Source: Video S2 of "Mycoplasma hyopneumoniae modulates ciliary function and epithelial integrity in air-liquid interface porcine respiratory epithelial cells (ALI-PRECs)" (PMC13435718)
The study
The authors grow primary tracheal epithelial cells from 6-week-old pigs at an air-liquid interface for about 4 weeks, so that they form a layered, ciliated epithelium, then add the bacterium M. hyopneumoniae (strain 232) and follow the cultures for up to 144 h.

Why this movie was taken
To check ciliary movement, which was scored by eye as present or absent. Grey-scale light microscopy without fluorescent markers. Eight panels: top row mock-inoculated, bottom row inoculated with the bacterium; columns are 24, 72, 96 and 144 hours post-inoculation (hpi). Each panel is a separate short clip, not a time-lapse between the columns. From the time course, the dose is probably 10^7.84 CCU/mL for 2 h. Black arrows mark a spot in every panel; their meaning is not given in the text available. The pig of origin, frame interval and length of the white scale bars are not stated.

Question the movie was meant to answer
Is there ciliary movement in each panel, and does it differ between mock and inoculated cultures or between times?

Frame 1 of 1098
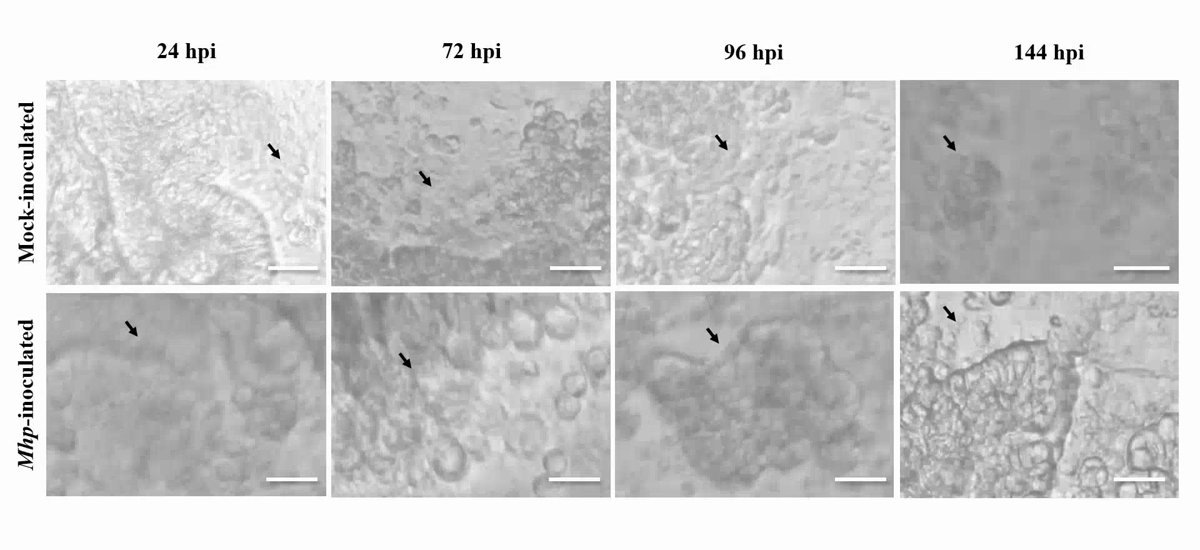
Pig tracheal epithelium works as a self-cleaning surface: ciliated cells carry hundreds of motile cilia on their apical face, secretory cells supply mucus, and basal cells beneath replace both. In each cilium, ATP-driven dynein arms slide the axoneme's microtubule doublets against one another, and the resulting bending, coordinated between cells, normally pushes mucus and trapped microbes toward the throat. M. hyopneumoniae has no cell wall and is known from other work to bind cilia through adhesins such as P97, after which cilia may stop beating, clump or be lost. The experiment asks whether beating persists over 144 h with the bacterium, compared with mock cultures.

At this instant the tissue is heterogeneous in both rows. Elongated cells line up side by side along the tissue border in the 24 h mock and 144 h inoculated clips, as expected of columnar epithelium seen partly edge-on. Rounded cells, probably shed or loosely attached, lie beside the tissue in the 72 h inoculated clip, but the 72 h mock clip has rounded cells too, so they cannot be assigned to infection. Individual cilia and bacteria are not resolved, and several clips, including 144 h mock, are too soft to judge surface detail. A still frame cannot show whether any cilia are beating.

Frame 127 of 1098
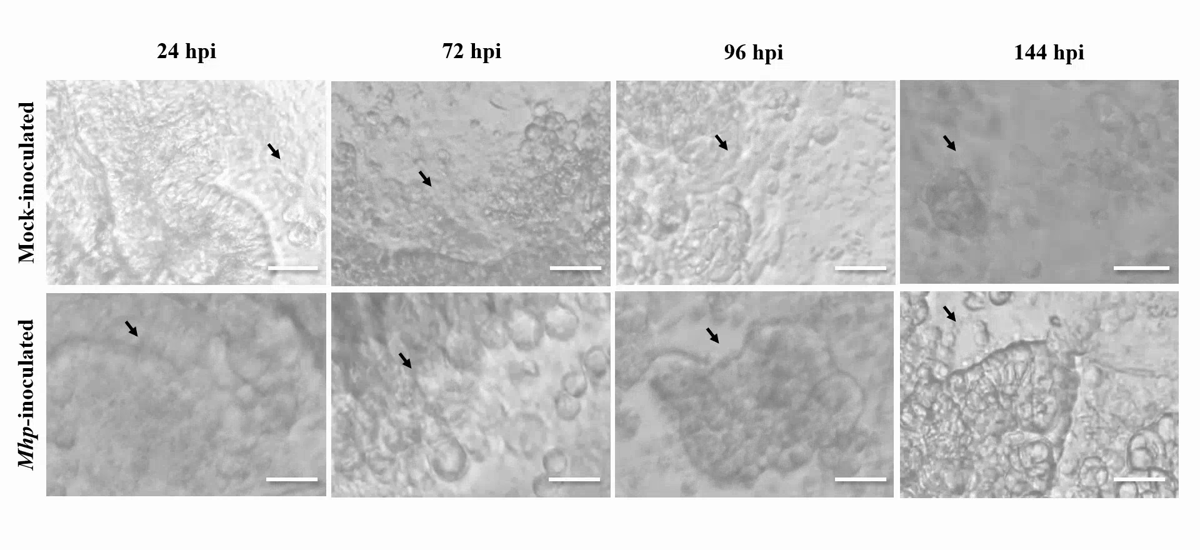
The mock cultures turn and stir loose cells at their surface, as expected if cilia still drive the fluid. At 96 h, a cluster of several cells beside the arrow turns counterclockwise, sweeping past a large rounded cell and tissue that stay put. The 144 h mock clump turns the same way, though more slowly, probably rowed by cilia on its own cells. In the 24 h mock clip, rounded cells shift in two pockets beside the folded border, and at 72 h they drift around the marked patch. Cilia are not resolved, so beating is inferred, and bulk flow could carry loose material too.

The inoculated cultures are quieter but not still. At 72 h the cells hold position, yet a small patch between the arrow and the large oval cell keeps flickering in place, as beating cilia or a trapped, jiggling particle would. At 24 h, dark patches come and go in one or two small pockets while the tissue around them is steady, so focus alone does not explain them. At 96 h, a small dark body comes and goes at the marked border. The 144 h epithelium stays fixed.

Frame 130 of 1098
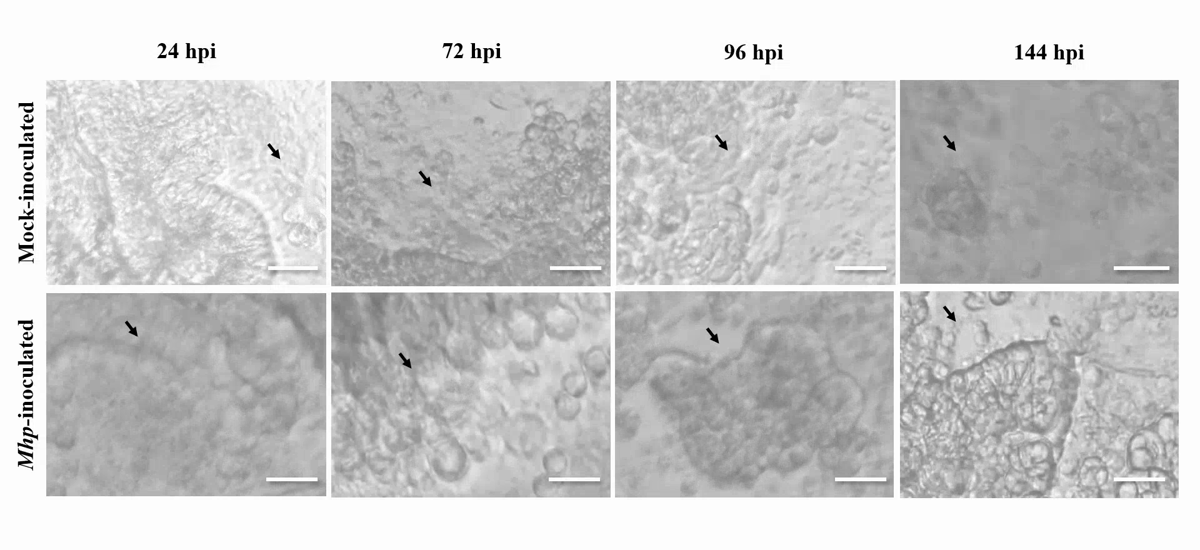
The 72 h mock surface does not show a real burst of movement here. In one frame step the fine texture around the arrow is smoothed, rounded cells over the epithelium disappear or jump, and detail then builds up again as short streaks, while the clustered rounded cells and the folded border hold still. Beating cilia shear the thin fluid above them and can carry unattached cells along, but they could not clear many cells at once and erase the surface texture. A restart of the clip, with video compression smoothing the first frames, is the likelier cause.

If so, the jump still carries some information: the loose cells over this patch ended the clip in a different arrangement from the one they began with, while the anchored cells did not move. That fits slow transport or stirring during the clip, by cilia or bulk flow. The 72 h inoculated cells do not visibly move over the same step, but so short an interval does not show that their cilia have stopped.

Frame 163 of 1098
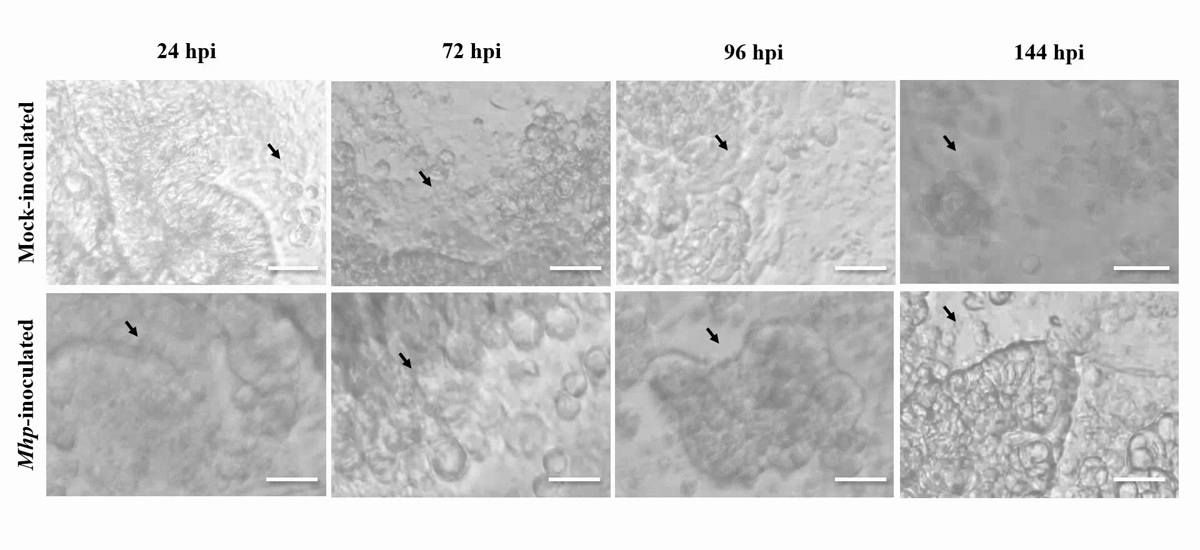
The mock cultures keep turning loose cells over anchored tissue. The 96 h cluster and the 144 h clump both continue counterclockwise, and the steady direction supports turning over a focus change. At 72 h, a rounded cell lies beside the marked patch and stays there while smaller bodies drift around it, as if it were caught on mucus or neighbouring cells.

At 24 h, a rounded cell appears beside the tissue border within a few frames and then creeps toward the rounded cells already there. The sudden appearance is probably a clip restart, because the other loose cells in that panel are rearranged at the same moment; only the creep that follows is real movement.

Among the inoculated cultures, the 72 h cells hold position while the small patch beside the large oval cell still flickers, the marked border at 96 h changes little, and the 144 h cells stay put. At 24 h, a dark rounded patch appears in a pocket within otherwise steady tissue, so some local movement persists there. None of this gives a beat rate.

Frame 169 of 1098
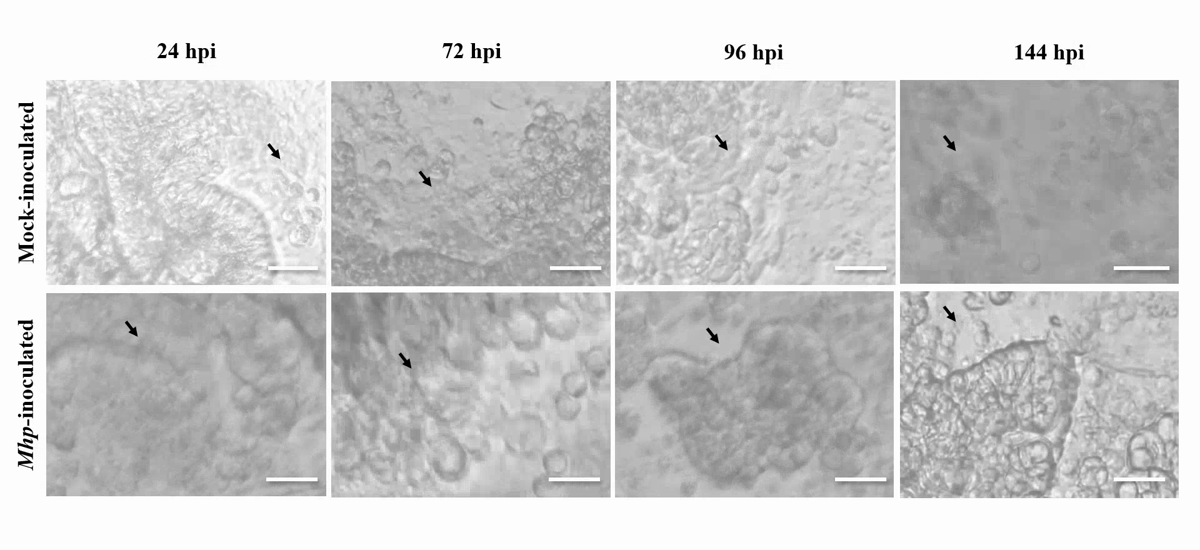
The 72 h inoculated epithelium shows no new movement over this brief interval. Its panel abruptly dims and blurs, then recovers over the next few frames. The large rounded cells, the close pair beside the tissue and the crowded cells near the arrow all come back in essentially the same places, so this is probably a clip restart or exposure change rather than a cell response. If it is a restart, these cells ended the clip about where they began, which fits weak or absent net transport at their surface. Cells stuck to mucus or to each other would also stay put, and cilia beating in a small patch, or without coordination, could stir fluid without carrying anything away.

The 96 h mock cluster jumps back to an earlier orientation beside the large rounded cell, again within a step or two, so that clip has probably restarted as well. The 144 h mock clump sharpens all at once while staying in place, which is a refresh of the video and not evidence of turning. Tissue in the remaining clips changes too little to show whether cilia are beating.

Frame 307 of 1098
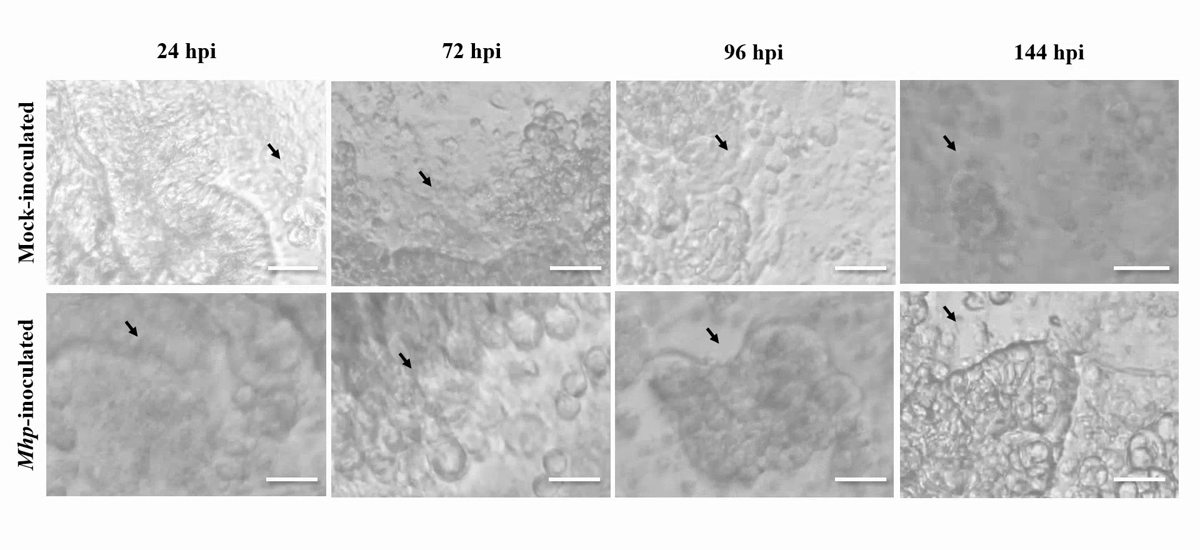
The 144 h mock clump is turning counterclockwise: its long axis starts roughly horizontal, tilts, stands nearly perpendicular to its starting direction, then tips further, about 100 degrees in all. Debris around it circles the same way. Cilia on its outer cells probably row it round; in human nasal cultures, healthy ciliated spheroids spin about their own axis by ciliary movement (PMC5364668). An eddy could also turn it.

The 96 h mock cluster does the same. It turns counterclockwise by roughly a quarter turn, carrying its cells past a large rounded cell that stays put, then jumps back to its starting orientation, as it did near frame 165. The clip is therefore a short loop, about 130 frames long. Loose cells near the marked spot at 72 h mock have also moved on.

At 72 h, the inoculated cells hold position while the small patch beside the oval cell flickers throughout. The 144 h inoculated epithelium and its neighbours stay fixed. At 24 h inoculated, dark patches shift in small pockets while the surrounding tissue is steady, so this is local movement and not focus.

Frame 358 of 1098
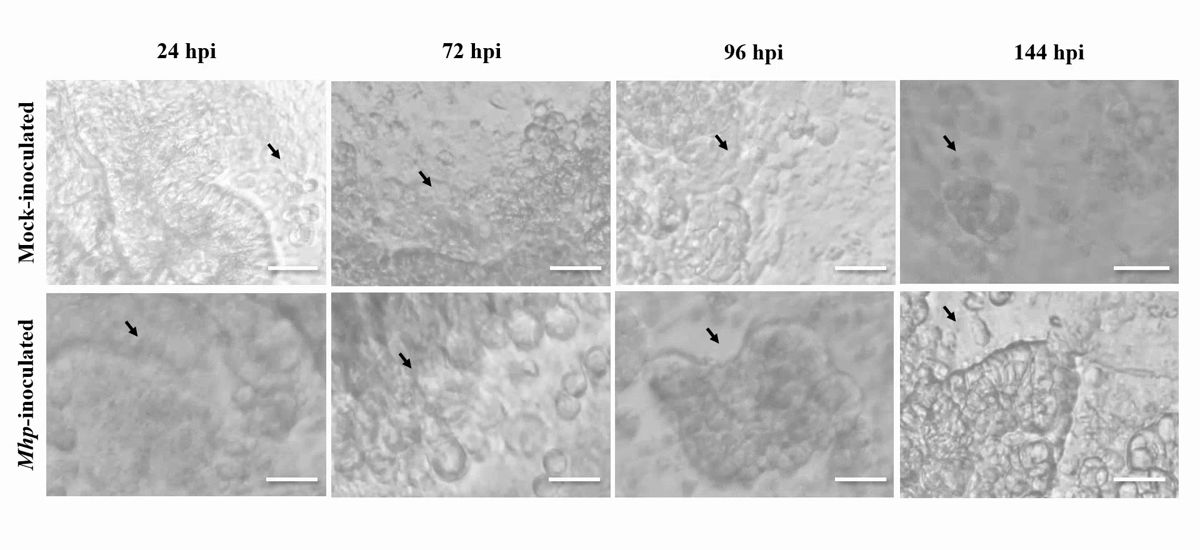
The inoculated 144 h culture shows its first clear movement. Early in the interval the oval body near the arrow switches in one step from nearly upright to strongly tilted and farther from the tissue, probably a clip restart; it then turns clockwise and sinks back toward the border, standing nearly upright by the end. The epithelium beside it stays fixed, so stage drift cannot explain the turn. Weak flow from remaining cilia, cilia on the body itself, or settling on a loose tether could.

The mock clusters keep turning counterclockwise: the 96 h one by roughly 45 degrees past the large cell that stays put, the 144 h clump by roughly 25 degrees as its face becomes broader and more lobed. Ciliary strokes probably drive both, though an eddy remains possible.

At 24 h mock, a rounded cell appears beside the folded border late, when the whole loose cluster is rearranged at once. This resembles the arrival near frame 147, about 200 frames earlier, so it is a replay. The 72 h inoculated cells hold position, with the small patch still flickering.

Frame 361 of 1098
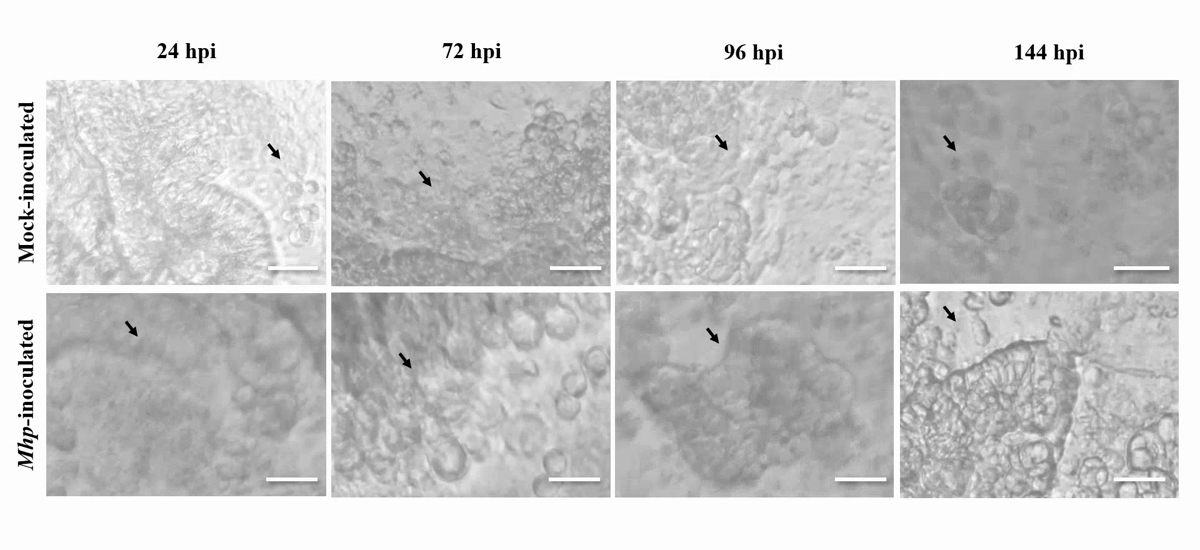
The inoculated 96 h tissue does not show a credible cell response here. Within one frame step its outline jumps and its surface texture blurs, and the next frame keeps the new position. The flap on one side of the marked notch sits lower while the opposite lobe sits slightly higher, so the whole piece looks a little tilted. Living tissue would be unlikely to reorient this fast while the other clips stay steady, so the clip has probably restarted, as I suspected for the 72 h inoculated clip at frame 169.

If so, the jump itself is informative: the tissue would have drifted or turned slightly during the clip, beyond the "changes little" I gave its border at frame 163. A loosely attached piece could be pushed by its own remaining cilia, but bulk flow, stage drift or a refocus would also fit. Cilia at the notch remain unresolved. The other cultures show no clear change, which is expected over so few frames.

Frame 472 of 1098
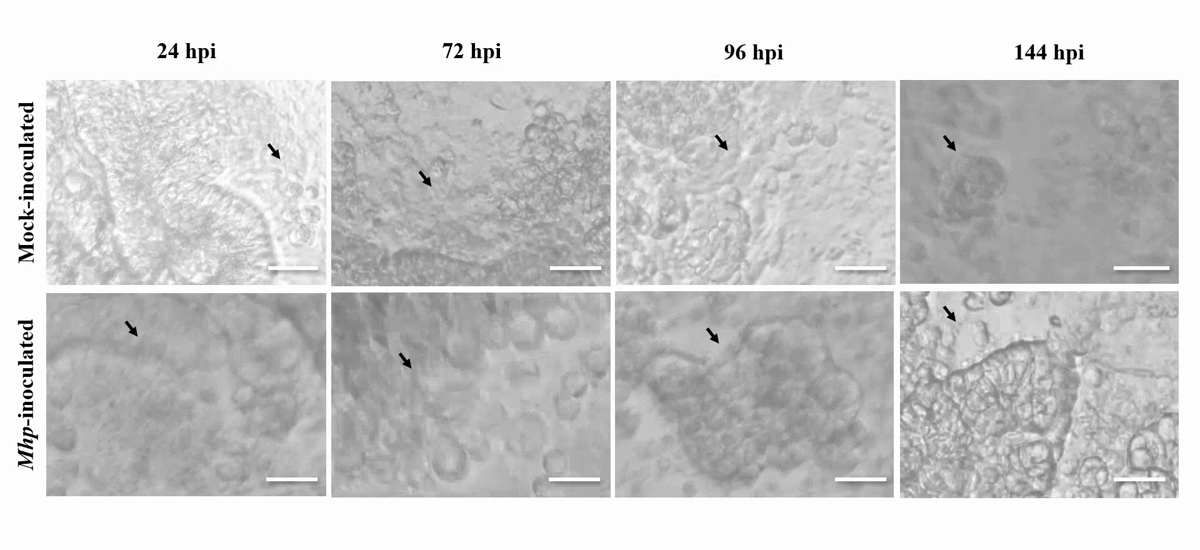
The 144 h mock clump keeps turning counterclockwise, but it does not travel far. Its abrupt shift toward the marked spot happens in one step, when its shape and the surrounding debris change too, so that is a clip restart; before and after it the clump turns nearly in place. Ciliary strokes on its outer cells probably drive the turning. The 96 h mock cluster also turns, then jumps back as its short loop restarts.

The inoculated 96 h piece moves too. After the jump at frame 361 its flap rises beside the notch, while the opposite lobe slides away from the arrow by about a fifth of the scale bar. The lower border and the debris nearby hold still, so stage drift is excluded, and a focus change alone would not slide one lobe sideways. Relaxation of a loose sheet, flow or remaining cilia could do it.

The 72 h inoculated cells hold position until the dimming returns, about 300 frames after frame 169, which makes a loop very likely; their small patch keeps flickering. At 144 h, the oval body finishes turning upright and then stays there beside fixed epithelium.

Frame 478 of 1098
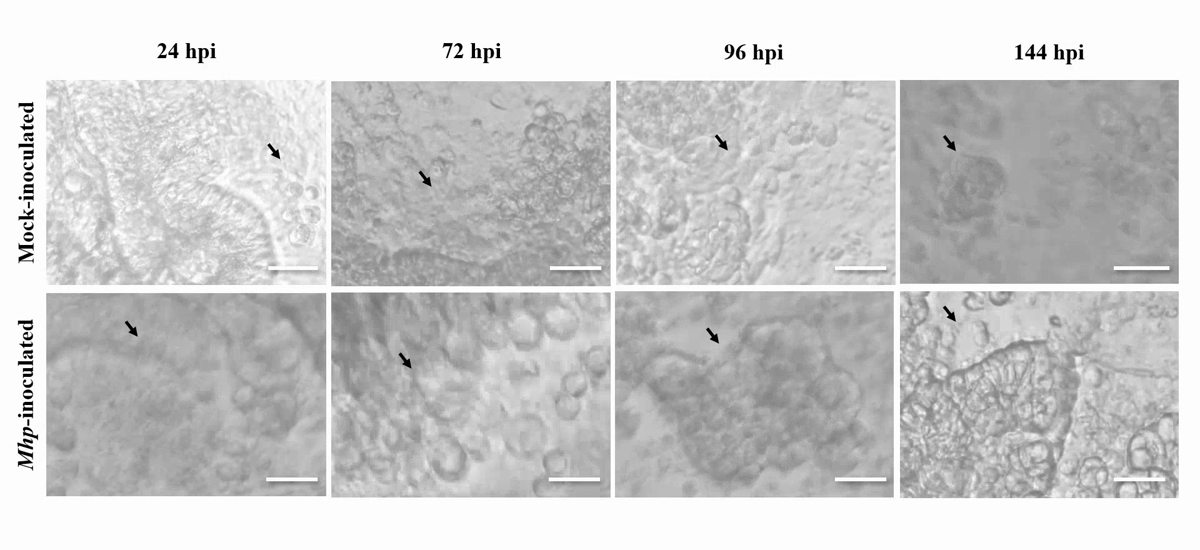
The 72 h inoculated epithelium shows no new movement. Its dimmed, blurred view lasts a few frames, then clears in one step, too abruptly for cells to change shape or for cilia to stop and restart. The large rounded cells, the close pair and the small cells farther out come back in essentially the same places, as at frame 169, which strengthens the loop reading. Their outlines were soft only because of the clip, so that softness should not be read as swelling or lysis.

What this replay leaves is the same weak evidence for little net transport at this surface. Cells held by mucus or by neighbours would stay put even over beating cilia, and the crowded area near the arrow does not resolve cilia. The other cultures hardly change, as expected over six frames.

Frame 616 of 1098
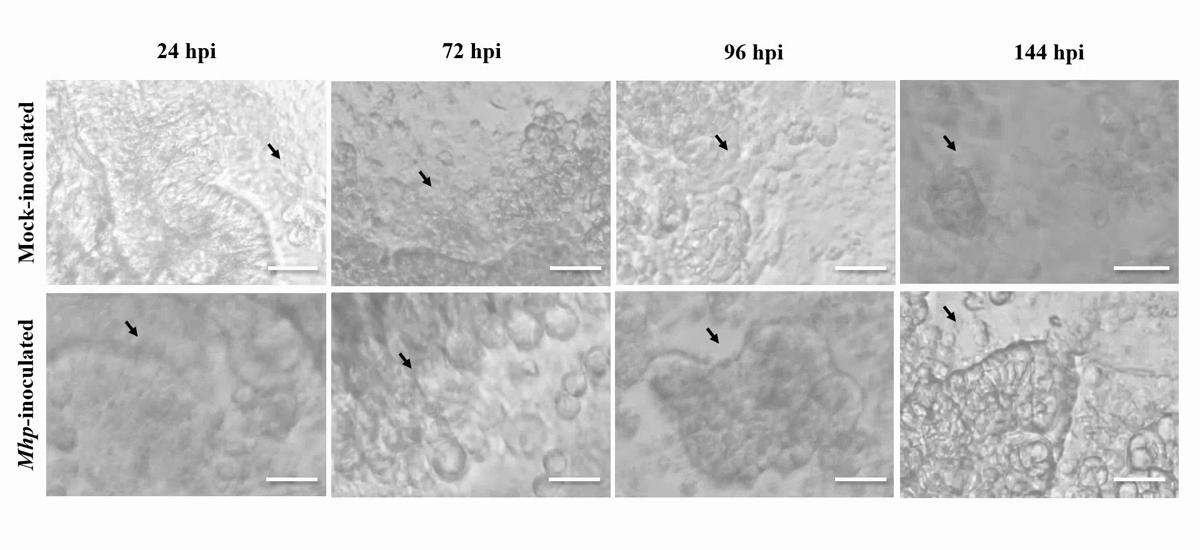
The 144 h mock clump keeps turning counterclockwise, by about 55 degrees here. It shows a broad face, then a slanting and a more upright lobed outline, then becomes compact, while its centre shifts sideways by only about a tenth of its width. Small debris circles it in the same direction. Strokes of cilia on its outer cells would probably spin it and draw the nearby fluid along, although an eddy could do the same.

The 96 h mock cluster again turns counterclockwise past the large rounded cell, jumps back near frame 565, and starts to turn again. This is the same short loop, not a new transport event. Loose cells at 72 h mock also drift around the marked patch over anchored epithelium.

The inoculated 96 h border gradually sharpens and its notch clears with little further displacement, so the earlier slow movement has nearly ended; focus may add to the sharpening. The 72 and 144 h inoculated cells hold position, but the 72 h patch flickers on, which weak local beating could produce without any transport. The 144 h oval body stays upright.

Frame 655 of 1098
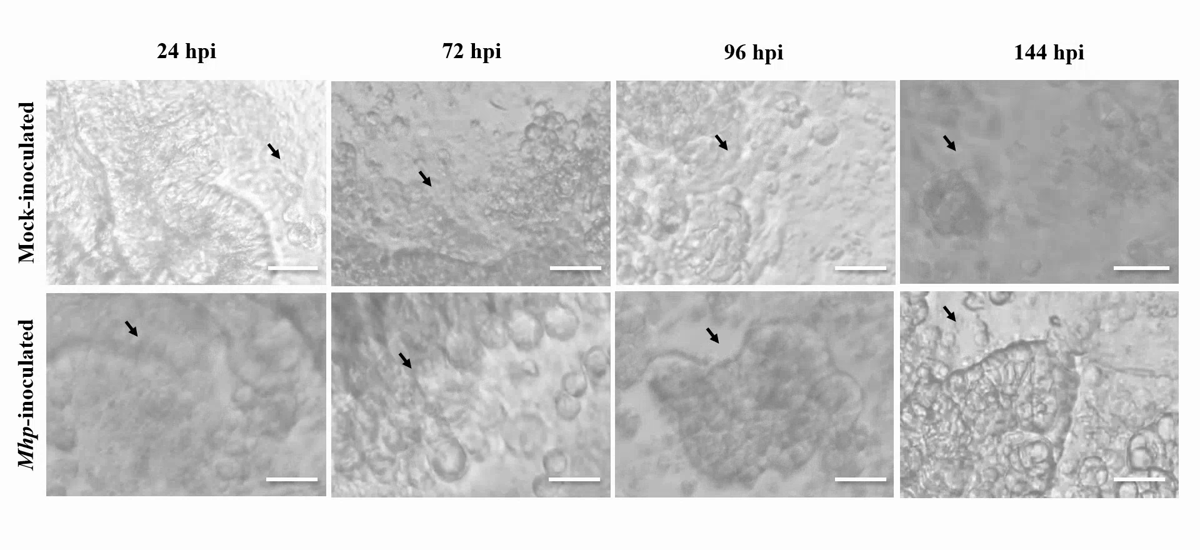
The 96 h mock cluster is swinging counterclockwise, by roughly 40 degrees, past a large rounded cell that stays put. Its cells keep together as they turn, so they are probably held by mucus or remaining junctions, while the large cell and the tissue border are anchored. Stage drift cannot explain that difference. Strokes of cilia on the cluster or on cells beneath it would drive such a turn, though an eddy in bulk flow could too. The clip loops about every 136 frames, so this is another pass of the same movement.

The 144 h mock clump changes from an irregular, lobed outline to a rounder, darker face while it turns slowly, by only about 10 degrees, with little net travel. Focus could contribute to the darker look.

The inoculated cells and tissue show no clear displacement, even at 96 h, where the piece has settled. At 72 h the small patch beside the oval cell still flickers among cells that do not move. This again suggests little transport there, without showing that cilia have stopped.

